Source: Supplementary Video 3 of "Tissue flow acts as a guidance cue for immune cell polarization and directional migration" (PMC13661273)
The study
The authors culture the anterior ventral blood island (aVBI) of Xenopus laevis embryos, the region EM cells (the first immune cells) come from, and ask how these cells find their way through surrounding tissue. Explants, dissected at about stage 18, contain ectoderm on top and mesoderm, including the EM precursors, below, on a fibronectin-coated dish.

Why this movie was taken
It compares EM cells in explants with an intact ectodermal layer ("native") with EM cells outside explants cut into smaller pieces to release them ("free"). Left panel: intact explant. Right panel: fragmented explant. Magenta is fluorescent dextran, injected into the C1 blastomeres to label EM cells; the grey image appears to be transmitted light and shows all the tissue. Clock in hours:minutes, 00:00 to 19:55, 240 frames, about 5 min apart. Scale bar 200 µm.

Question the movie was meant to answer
Do the shape and movement of EM cells differ between those within an intact ectodermal layer and those outside it, and if so how?

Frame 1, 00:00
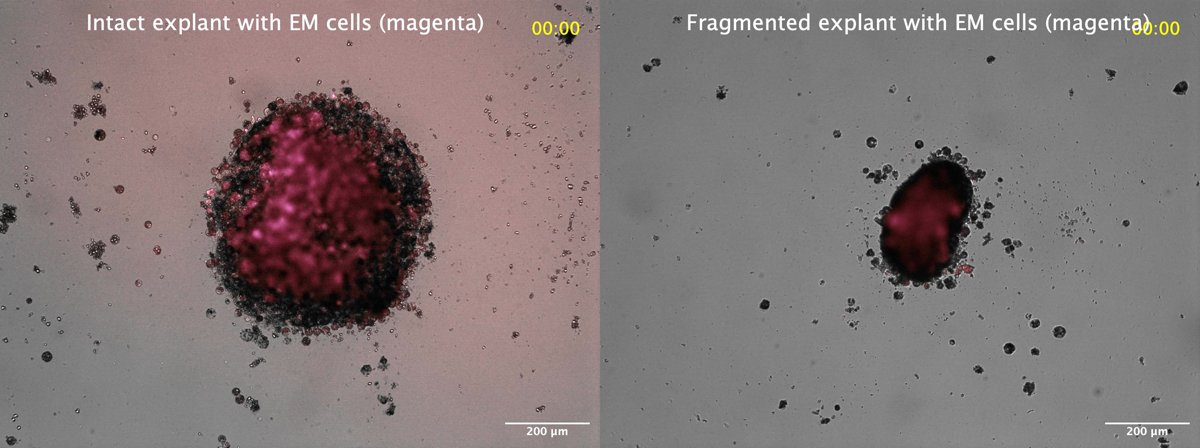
The anterior ventral blood island (aVBI) makes the tadpole's first immune cells. In the embryo, myeloid precursors leave this ventral mesoderm as individual cells and spread through the body, largely beneath the ectoderm, well before a working circulation exists (PMC13607135). The explant keeps the essentials: ectoderm above, EM precursors in the mesoderm below, and fibronectin for integrins to grip. Cutting the tissue smaller should release EM cells onto open matrix, so the comparison asks whether surrounding ectoderm changes how they shape themselves and move, for instance by confining them or supplying adhesion or chemical cues. Dextran is a lineage tracer passed to all C1 descendants, so label alone does not prove that a cell is an EM cell.

At present neither tissue has spread, and EM dispersal has not visibly begun. Labelled cells remain packed inside both pieces, the intact one about 550 µm across and the fragment roughly 200 by 300 µm, and thick yolky, pigmented tissue blurs their outlines. Cells around the margins are mostly round, without an obvious spreading sheet or long protrusions, as expected if attachment is only starting. The rounded cells and clumps scattered nearby were probably shed in dissection. A small labelled patch at the fragment's edge may be an early escapee, but one frame cannot show migration.

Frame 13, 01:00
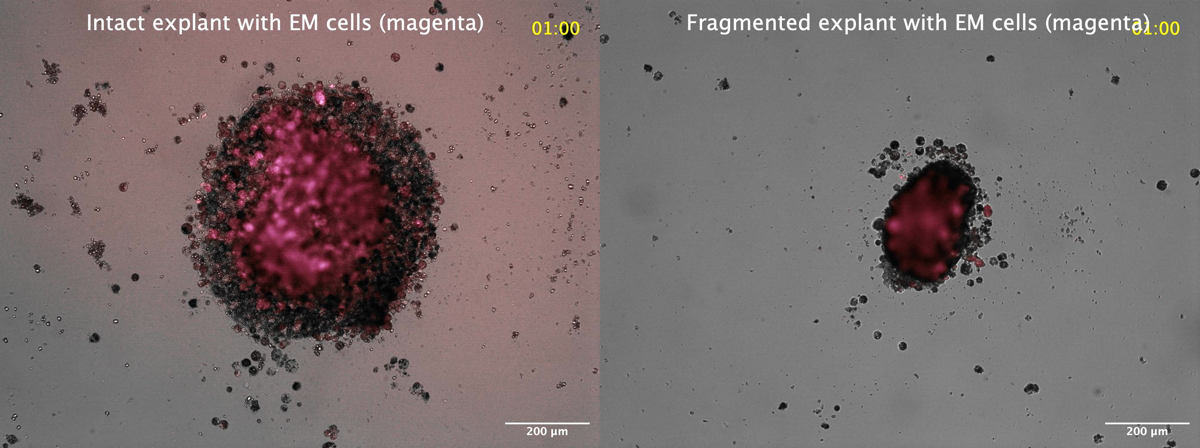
The intact explant is beginning to settle and spread on the fibronectin, while the fragment mostly holds together. Over the hour the intact piece widens steadily by roughly 10%, from about 550 to nearly 600 µm, and its rim loosens so that more rounded, dextran-labelled cells can be told apart among unlabelled ones. Integrin attachment and traction at the base probably drive this, but slumping of soft, yolky tissue could contribute. The expansion is collective, and I see no elongated labelled cells leaving the tissue.

The fragment becomes slightly rounder, as expected if cell–cell cohesion still outweighs adhesion to the dish. The labelled patch at its edge stays close by, and a second, rounded labelled cell now sits beside the tissue; whether it crawled out, was shed or drifted in is unclear. Other labelled cells crossed the open dish by hundreds of micrometres within ten minutes, far too fast for crawling, so these were loose cells carried by the medium. EM migration remains unproven in either explant.

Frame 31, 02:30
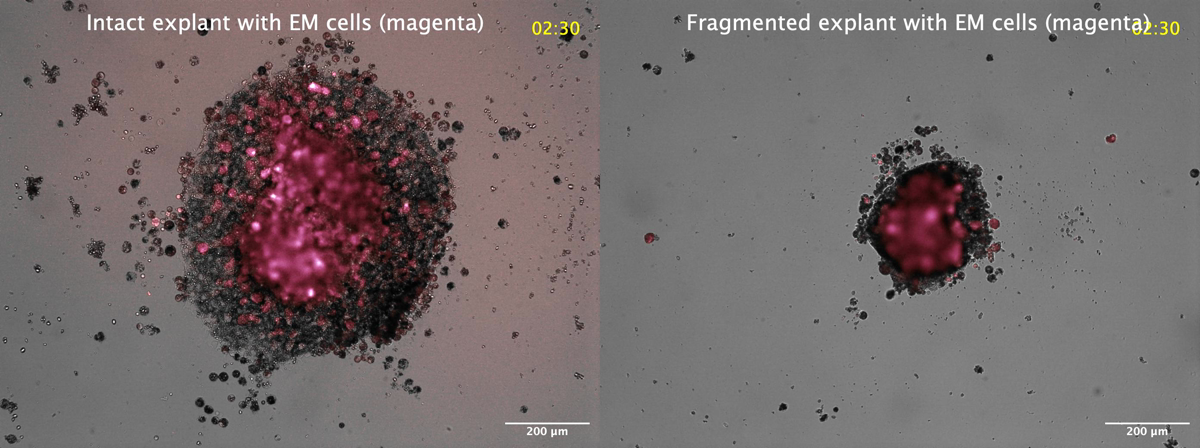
The intact explant is now thinning outward into a collective sheet, and its labelled cells are becoming separated within it. It widens steadily from about 580 to 660 µm, and the rim becomes more translucent and smoother-edged, as expected if integrin-based traction on fibronectin is pulling a coherent layer outward, probably ectoderm. Meanwhile the dense labelled core narrows and more individual labelled cells stand out among unlabelled neighbours around it. They may be starting to disperse, but thinning tissue would also spread them passively and make them easier to see. Almost all are still rounded, so active EM migration is not shown.

The fragment also begins to attach: a collar of cells extends around its dense core, widening it from roughly 260 to 330 µm, with no clear stream of labelled cells leaving. Two rounded labelled cells appear far out on the open dish within the last 15 minutes, so they were probably carried there by the medium rather than by crawling.

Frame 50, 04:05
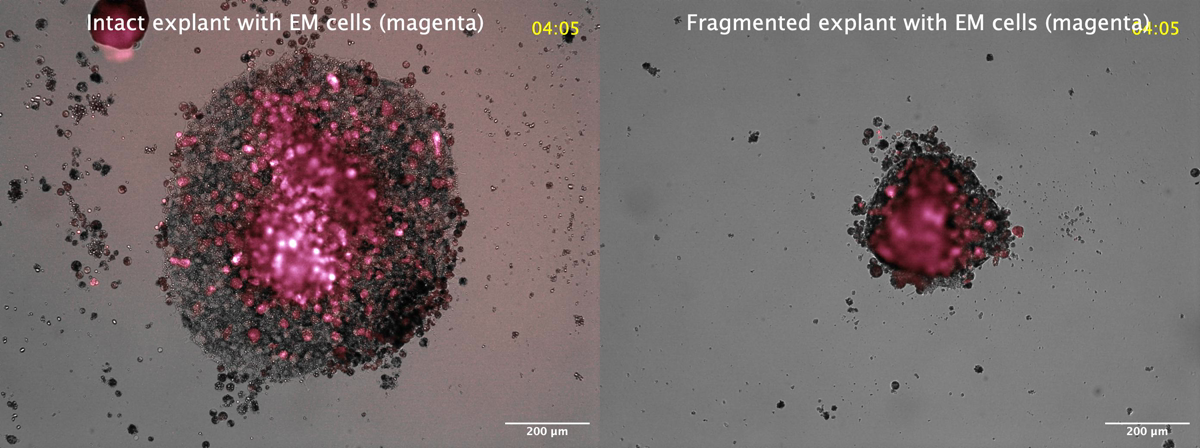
Some labelled cells in the intact explant now appear to be migrating on their own, not just being carried by the spreading tissue. One bright cell, probably the same one throughout, moves toward the margin at roughly 2–3 µm/min during the first 50 minutes, faster than the nearby rim advances, and alternates between rounded and elongated. At the edge it slows and lies stretched along the rim instead of leaving, which may mean it favours contact with neighbouring cells, though one cell cannot settle that. The explant keeps widening, from about 660 to 730 µm, and its labelled core resolves into more separate cells. Most are still compact, and thinning tissue also makes them easier to see.

The fragment changes from round to blunt-cornered as its collar extends unevenly, probably where adhesion is strongest. Labelled cells at its margin stay round and close by. The two distant labelled cells left their places within 15 minutes, confirming that they were unattached.

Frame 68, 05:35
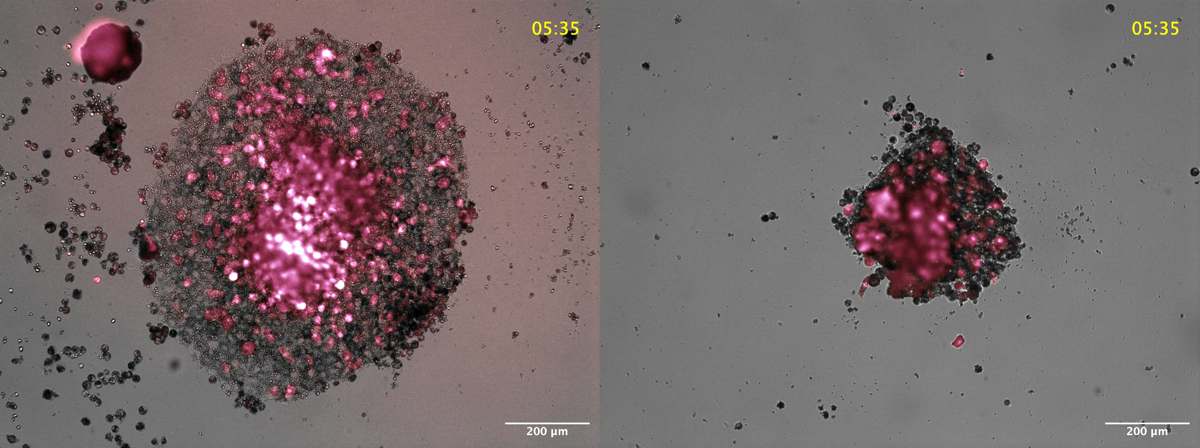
EM cells have probably begun to leave the fragment, while those in the intact explant stay within the sheet. From the fragment's lower margin, one labelled cell appears just outside the tissue by 05:20 and lies about 100 µm away at 05:35. It moves roughly 45 µm in those 15 minutes, about 3 µm/min, and turns from round to angular, which fits crawling on fibronectin better than the larger jumps of drifting cells, though two positions cannot exclude drift. A second labelled cell is stretching out from the same margin. The collar keeps spreading, from about 390 to 440 µm, and the core loosens into separable labelled cells.

The intact sheet advances from about 730 to 770 µm across. Labelled cells near its rim alternate between elongated and compact and turn along the edge, yet none visibly crosses it. This strengthens the idea that contact with the sheet retains them, probably through adhesion, confinement or local cues, which the movie cannot yet separate.

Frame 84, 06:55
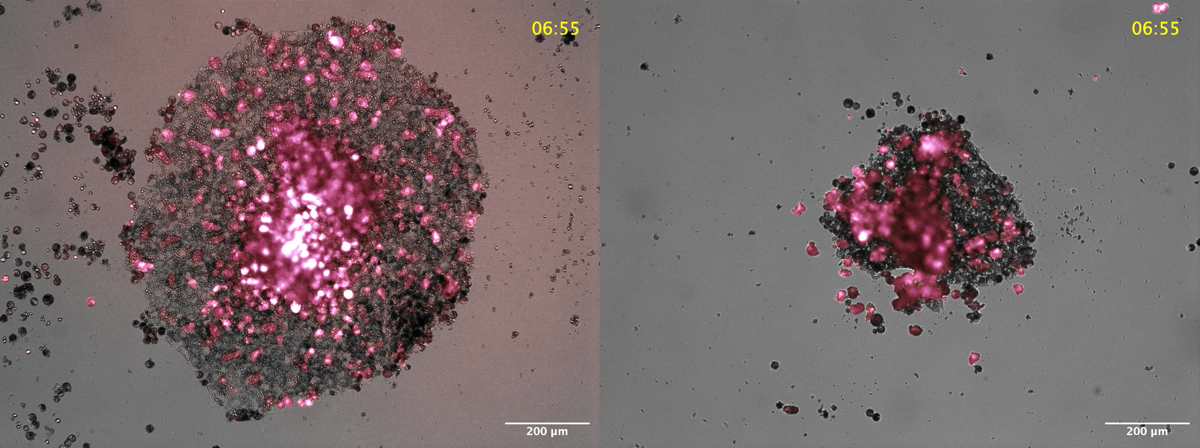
EM cells are now leaving the fragment one after another. Few labelled cells lie outside it until about 06:15, but by 06:55 roughly eight to ten ring its lower and lateral margins, mostly rounded or blunt. The earlier escapee reverses direction repeatedly at about 2–4 µm/min and ends only about 50 µm from its start, which supports active crawling over passive drift but shows little persistence. The fragment's core also loosens, so weaker cohesion may be helping cells escape. The labelled clump appearing far from the tissue at 06:55 probably floated in.

The intact sheet advances more smoothly, from about 770 to 850 µm across. Its labelled cells are more widely spaced, and many alternate between compact and elongated, faster than sheet stretching would explain. One bright cell changes shape at the margin for an hour yet stays there as the rim advances. Contact with the sheet therefore seems compatible with motility while discouraging exit; whether ectodermal adhesion, confinement or signals are responsible remains open.

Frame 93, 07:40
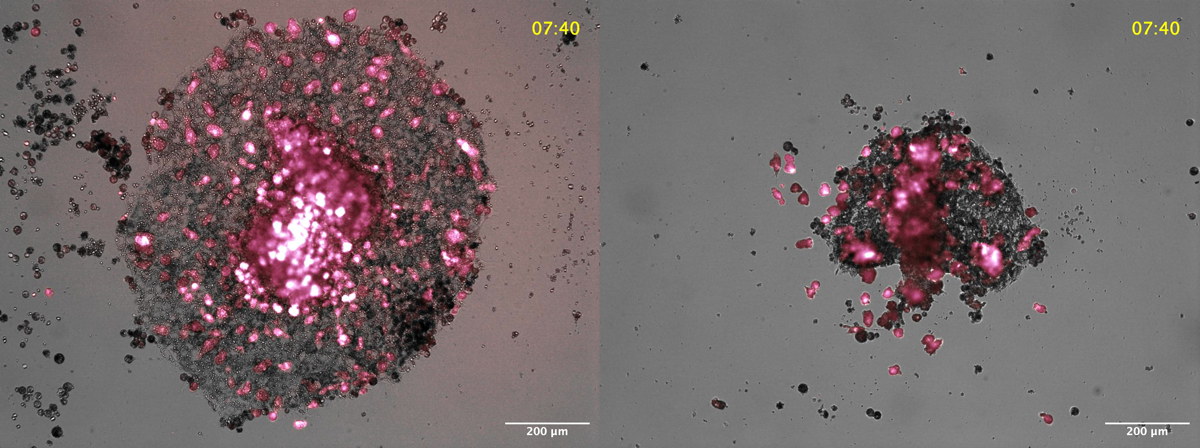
EM cells keep leaving the fragment, now from its upper lateral margin too, and about 15–20 labelled cells surround it. As that side's labelled mass loosens, several single cells appear beside it from 07:10 onward, so they have probably come from there. The free cells are blunt or angular with short points and crawl at about 3–4 µm/min, but without lasting direction: one moves some 50 µm away by 07:10 and then partly returns, and the lower escapee turns back toward the tissue and apparently meets another labelled cell. Not all labelled cells disperse, since some inside the fragment gather into a compact clump, perhaps through mutual adhesion.

The intact sheet advances from about 850 to 900 µm across, with labelled cells elongating and rounding among their neighbours. Nearly all stay within it, though one at the lower rim now seems to sit just outside. Retention by the sheet therefore looks strong but not absolute, if that cell crawled out rather than being shed.

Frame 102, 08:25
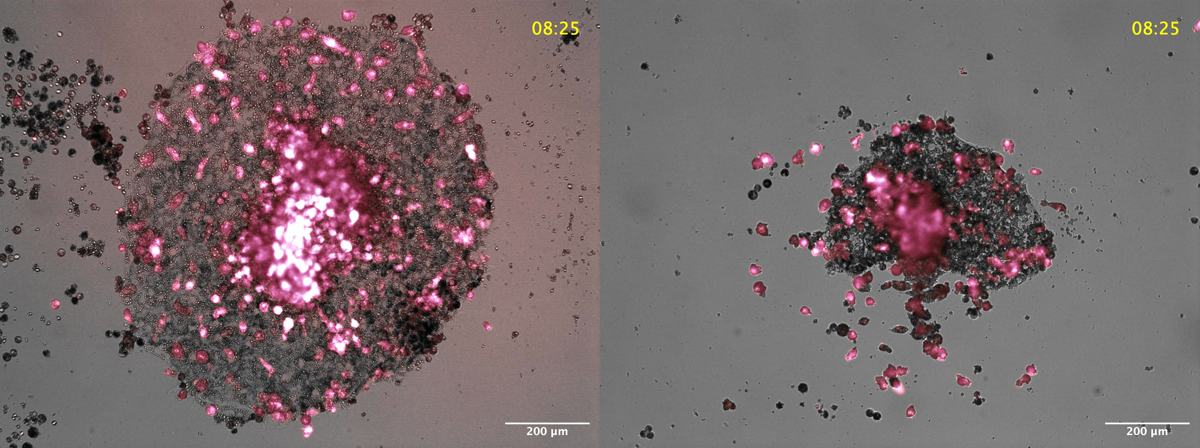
EM dispersal from the fragment speeds up as its labelled groups break apart. The two bright clumps in its lower corners hold until about 08:00, then loosen into single cells, so the clumping I noted earlier was temporary rather than lasting adhesion. About 30 labelled cells now surround the tissue, now also above its far lateral side, some roughly 200 µm out. One distant cell crawls about 100 µm back toward the fragment at up to 4 µm/min, pausing midway and stretching as it goes; random turning or attraction to tissue could explain this. A ragged string of labelled cells also extends from the lower margin, while the core becomes shorter and more compact.

The intact sheet has almost stopped widening, at about 900 µm, yet labelled cells within it still elongate and round, especially near its upper rim. Their shape changes therefore do not depend on sheet expansion. One or two sit just outside the edge, but there is no comparable exodus, strengthening the case for retention by the sheet.

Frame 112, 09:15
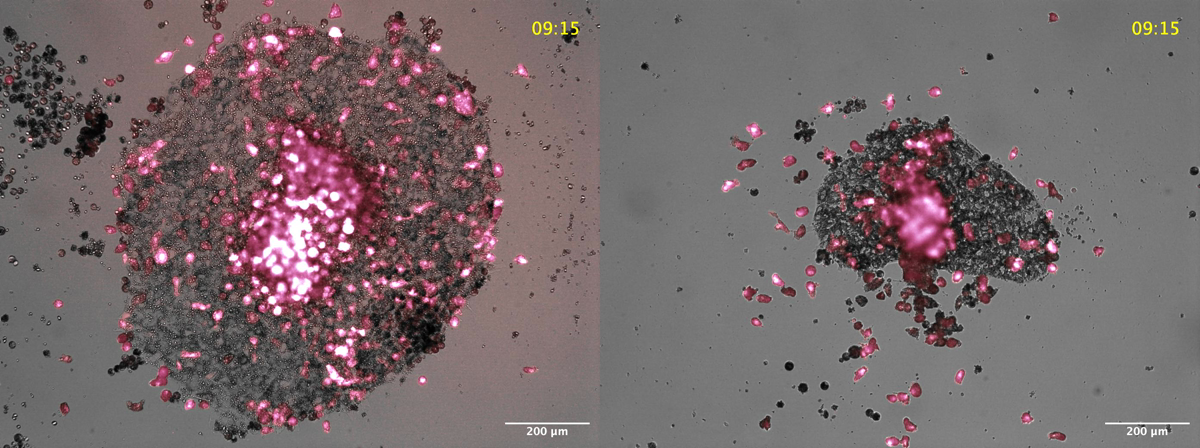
Retention by the intact sheet now looks leakier than I suggested. The sheet hardly widens beyond about 900 µm, yet labelled cells increasingly appear just outside several margins, about ten by 09:15. The sheet is therefore not sweeping them outward, and some have probably crawled across its rim. At least one outlying cell seems to have entered from beyond the field, however, and a large labelled mass drifted past at 08:40–08:50, so not all can be counted as escapees. Most labelled cells remain inside, elongating and rounding.

The fragment keeps dispersing EM cells onto the fibronectin. Its side clusters thin out, and the string below breaks into separate cells. One free cell changes from compact to a narrow, tailed shape within about ten minutes, consistent with traction and delayed rear release. Nearby unlabelled spindle-shaped cells show that motile-looking shapes are not unique to the tracer-labelled population. The labelled core first rounds up by 08:40, then loosens into a trail toward the upper margin, probably as cohesion between its cells gives way again.

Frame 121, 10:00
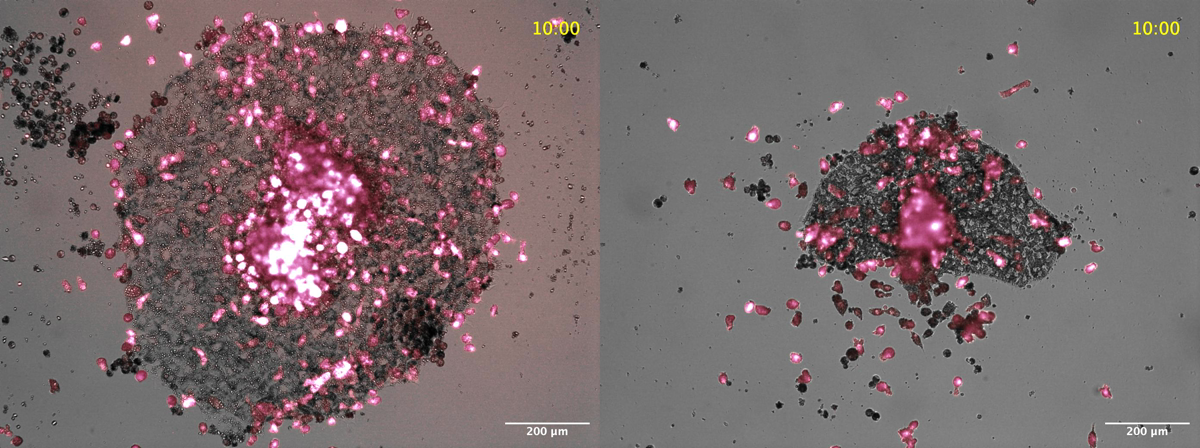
EM cells now disperse within the fragment's own sheet as well as outside it, which gives a useful comparison within a single explant. The trail from the core pulls away by about 09:40 and becomes a separate labelled group at the upper margin, while another gathers at a lateral margin from 09:30. Single labelled cells between them change from compact to narrow streaks and back within minutes, probably by crawling under or among sheet cells; the sheet widens only slightly, so passive stretching is an unlikely cause.

Below the fragment, the string is now mostly separate short, pointed cells, labelled and unlabelled, though one mixed clump draws together again. On open fibronectin, one outlying cell, if tracked correctly, travels about 200 µm farther out at roughly 4 µm/min, and another stretches to about 70 µm. Free EM cells can therefore elongate and sometimes persist.

The intact sheet stays near 900 µm. Its lower labelled cluster loosens toward the rim, and many labelled cells line the margins rather than dispersing far, so retention remains strong though leaky.

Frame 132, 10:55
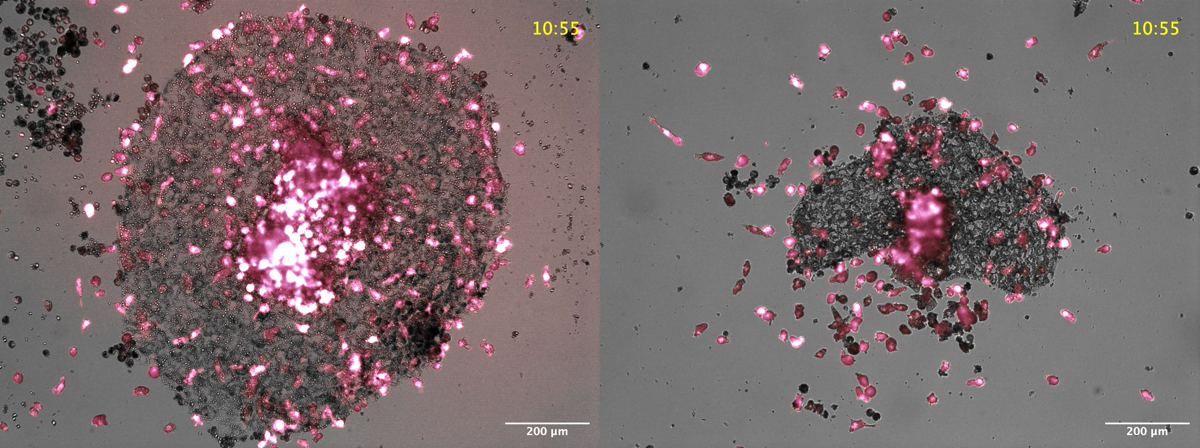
EM cells continue to disperse from the fragment, mainly because the labelled groups that gathered at its upper and lateral margins at 10:00 come apart. The upper group loosens first, from about 10:20, and single cells then lie up to roughly 150–200 µm above the tissue. Some labelled cells regroup within the sheet there by 10:45, so these associations are temporary. The fragment's sheet changes outline but barely widens, so spreading cannot explain the exit. Random crawling could produce this scatter; mutual repulsion on contact is possible but not shown.

One isolated free cell, apparently the same throughout, moves out about 90 µm by 10:20, returns as quickly, at roughly 4–5 µm/min, then nearly stops and stretches to about 90 µm, perhaps because its rear stays attached.

The intact sheet holds near 900 µm while labelled cells become more evenly scattered through it, some as narrow streaks. More also appear outside its lateral and lower margins, so elongation occurs in both settings and retention remains partial.

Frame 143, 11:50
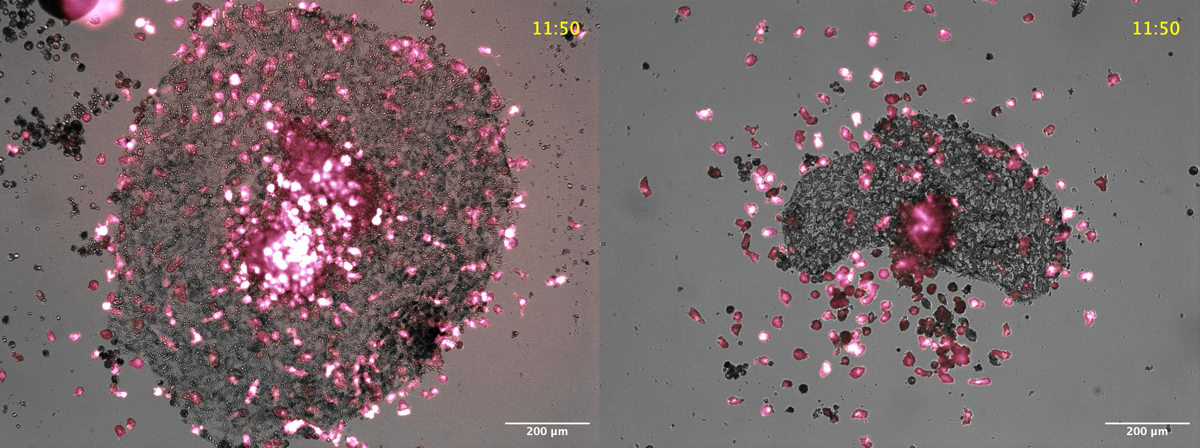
The fragment is now emptying its core onto the fibronectin. At 11:05 the core has a broad lower lobe and short labelled projections into the sheet; by 11:50 the lobe has shrunk and the core is smaller and rounder. Single labelled cells meanwhile line the notch beneath it and crowd the dish below, so the lobe probably supplies many of them. The upper group also finishes breaking up. The sheet widens only about 5%, too little to explain this scatter.

The outlying stretched cell both probes and then releases. Apparently the same cell reaches about 120 µm by 11:00, shortens to roughly 55 µm while turning by 11:10, and grows again to about 110 µm with a forked end by 11:20, all nearly in place. It shortens from 11:35 and travels about 130 µm in the 20 minutes to 11:50, at roughly 6 µm/min, which fits delayed rear release. A cell on open matrix can therefore extend and retract without tissue around it, although most other free cells are compact or blunt.

The intact sheet begins to widen slowly again, to about 950 µm. Its lower labelled cluster loosens along the rim, and labelled cells line its margins, some just outside, while most remain within; retention still looks partial. The loose cells beyond its upper margin shift as a large body floats past, so that is not migration.

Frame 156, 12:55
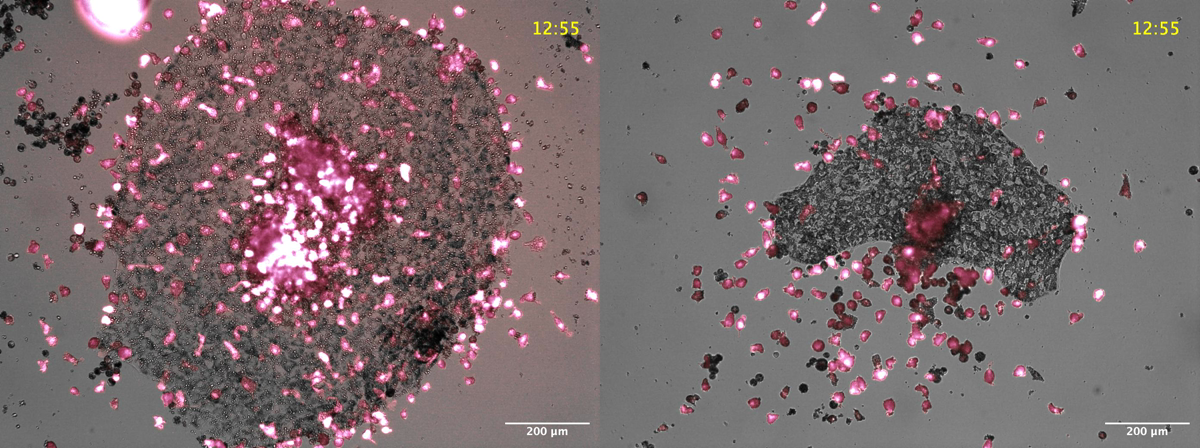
EM cells inside the intact sheet now squeeze among their neighbours, and their shape contrast with the free cells becomes clearer. Between core and rim, labelled cells turn into narrow, curved or even forked streaks and shorten again within 10–15 minutes. The sheet widens only slowly, to about 980 µm, far too slowly to stretch single cells so fast, so crawling through tight, changing gaps explains this better. Labelled outlines more than 2.5 times as long as wide are about three times as common within the sheet as outside it. One bright, dumbbell-shaped cell lingers at the core's edge until about 12:20; apparently the same cell then moves away at roughly 4–5 µm/min, so confinement need not slow these cells. Cells still slip outside the lateral and lower margins, and the exit remains partial.

Most free cells around the fragment are rounded, blunt or teardrop-shaped, with only a few tapered. They scatter further as the lateral cluster disperses and the mixed groups below break up, while the core trails more labelled cells into the notch. The fragment's sheet itself becomes angular, with concave edges between pointed corners, probably tension between firmly anchored sites.

